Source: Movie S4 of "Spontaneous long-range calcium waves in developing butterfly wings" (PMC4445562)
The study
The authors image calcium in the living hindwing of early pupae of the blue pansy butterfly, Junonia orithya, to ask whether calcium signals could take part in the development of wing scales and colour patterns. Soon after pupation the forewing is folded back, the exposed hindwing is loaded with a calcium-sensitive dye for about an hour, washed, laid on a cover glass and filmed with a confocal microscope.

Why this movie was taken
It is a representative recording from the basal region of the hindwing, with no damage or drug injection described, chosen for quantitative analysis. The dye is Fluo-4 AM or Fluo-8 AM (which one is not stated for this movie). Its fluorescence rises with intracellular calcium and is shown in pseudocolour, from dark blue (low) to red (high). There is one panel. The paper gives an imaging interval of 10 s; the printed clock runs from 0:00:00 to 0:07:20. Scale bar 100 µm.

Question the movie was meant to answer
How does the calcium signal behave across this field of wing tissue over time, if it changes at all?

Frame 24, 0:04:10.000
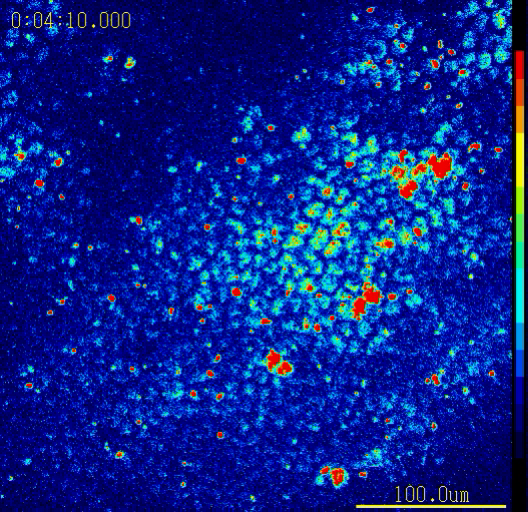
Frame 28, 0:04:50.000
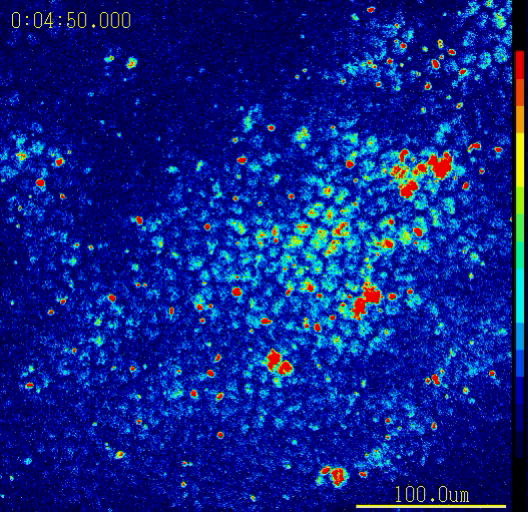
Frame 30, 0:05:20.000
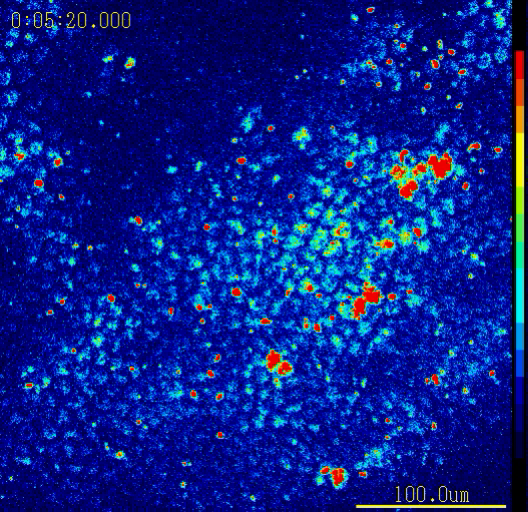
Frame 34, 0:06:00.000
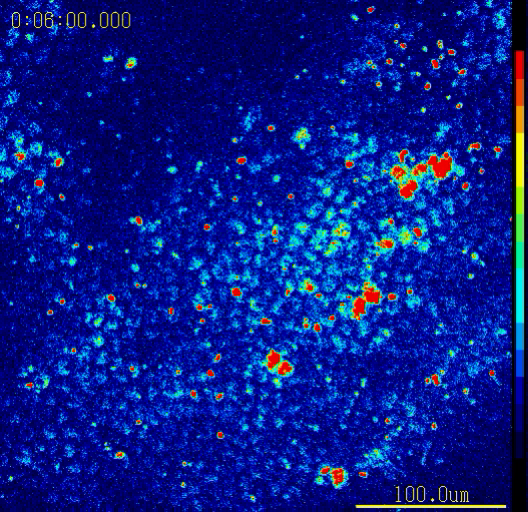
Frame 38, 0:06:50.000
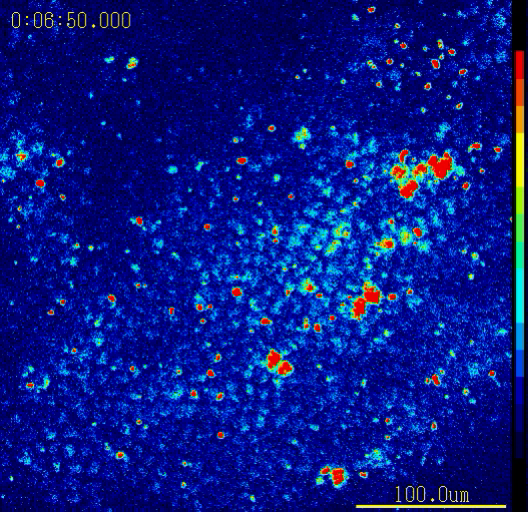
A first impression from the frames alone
Cells switch on in sequence but recover almost together, and recruitment stops as recovery begins. Seen: arrival is spread over about two minutes, but these groups pass half recovery within about 40 s of each other. The corner stays above half for just over three minutes, later cells for only about one and a half to two. The decline steepens after 4:50, while the last weak recruits finish by about 5:40. Inference: a fixed timer in each cell predicts a trailing edge that follows the front at constant delay, which is not seen. A shared, waning drive such as extracellular ATP or IP3 equalised through junctions, or tissue-wide loss of excitability, could end both the elevation and the relay. Alternatives are smaller release in late cells, so shorter signals, and a focus change. Sheet outside the wave dims far less, which argues against bleaching alone.

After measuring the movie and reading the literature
Most late-starting wing cells recover with early ones
In one slow calcium wave in a butterfly pupal wing, patches of the main responding area turned on over about two minutes but turned off within about one minute, while patches further along recovered about 70 seconds later; what sets the recovery time was not tested.

First, what could not be tested: nothing here perturbs the tissue, so the cause of recovery is unknown; and no other movie gives a clean repeat. What follows describes one wave in one wing.

The wave enters at the upper right and crosses toward the lower left. I converted pseudocolour to intensity, used the printed clock, and timed half-rise and half-decay in cell-sized blocks. In 209 of 280 timed blocks, the right-hand sheet, the middle 80% switch on over 114 s but switch off over 57 s. Offset follows onset with slope 0.23; identical pulses injected at the same onsets give 0.98, and independent halves of each block give 0.25. Without the corner the slope is 0.37, still far from one, but onset and offset do correlate. The sheet boundary was chosen after seeing the map, and neighbouring blocks are not independent.

The synchrony is not field-wide. In 56 of 280 blocks on the left, recovery comes about 70 s later, and the whole-field slope is 0.46. Early decay is less synchronous than half-decay (slope about 0.6). Recruitment tails off and does not stop: 23 of 280 blocks start after 260 s, 14 after 280 s, the last near 325 s, while the sheet's decline steepens at about 280-320 s.

Focus or lamp changes are unlikely: left cells rise while the sheet falls, drift is below half a pixel and saturated spots are steady. Peak height does not predict duration (rho 0.09), but baseline brightness (-0.46) and relative rise (0.34) do to some extent.

Elsewhere, low slopes appear in 2 of 23 events by one method, both in the contaminated S1 movie, and in 5 of 8 windows by another. The methods disagree, so I count no repeat.

One identical timer in all cells is rejected for this sheet, and so is one simple tissue-wide shut-off. A waning shared drive (about 40%) and pulse lengths graded by position (about 35%) both remain; position and onset are too closely linked in one wave to separate them.

The source paper already plots the pattern in Fig. 2b without discussing it: ROIs 1-3 start up to two minutes apart and decline together, and ROI 5 outlasts them. In Drosophila wing discs, waves with a less coordinated trailing edge and collapse at maximum extension are known (PMC5317010). What remains new is the measurement in one butterfly wave.

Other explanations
1. Cell-own pulse lengths graded by position or excitability, no shared drive. For: duration falls with onset, onset follows position, and baseline brightness goes with duration (rho -0.46). Against: it must by chance nearly cancel arrival delay. About 35%; not excluded.
2. Two domains, the left one a separate event: left-edge cells start ~230-245 s; within-domain slopes 0.23 and 0.12 [-0.17 to 0.44], offsets 70 s apart. About 15% as the whole account; can coexist. The left estimate is close to the end of the film.
3. Focus, illumination or bleaching: under 5%. Left cells rise while the sheet falls; saturated fraction steady; drift <=0.4 px. A quiet patch does dim ~8% by the end.
4. Smaller release in late cells: peak alone does not account for it (rho 0.09), though dF/F has a weak relation (0.34).
5. One identical timer in all cells: rejected for this sheet (0.23 or 0.37 against 0.98). In S3, 4 of 7 components are 1.01-1.03, the other three 0.78-0.83; window estimates there are 0.68-0.86.

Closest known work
Nearest: PMC5317010 (opened by keyword; Drosophila wing disc). Waves have a trailing edge that falls in a 'less coordinated fashion' than the front; at maximum extension 'the wave front signal collapsed' and decrease spreads over the whole area. Same: trailing edge uncoupled from front, decline once expansion ends. Left as new: only the per-block onset/offset measurement and its flat slope in one butterfly wave; there the fall spreads, here it is near-simultaneous in the sheet.
PMC4980486 (opened by keyword): slow IP3R waves in Drosophila discs, pulses ~3.7-6 min, fronts ~0.5-0.8 um/s; offset synchrony not in passages read.
PMC11856899 (opened by keyword; same species): largely synchronised, attenuating oscillations near damage; offset timing not in passages read.
PMC5640625 (abstract opening only): astrocyte waves, gap junction and diffusing ATP. PMC8601605 (abstract opening only): wing-disc model. Neither was opened.

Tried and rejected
First colour inversion gave no output; replaced by a lookup cube. Three baselines and three block sizes gave whole-field slopes 0.38-0.50, all below 1. Quiet-patch scaling left more blocks without a half-decay (12-36 against 0-6). Peak height as sole cause of duration, and a global brightness or focus step at the missing 300 s frame (left groups rise across it), were rejected. S1 low slopes are reported but not counted as a repeat, because of merged waves and stripe frames.

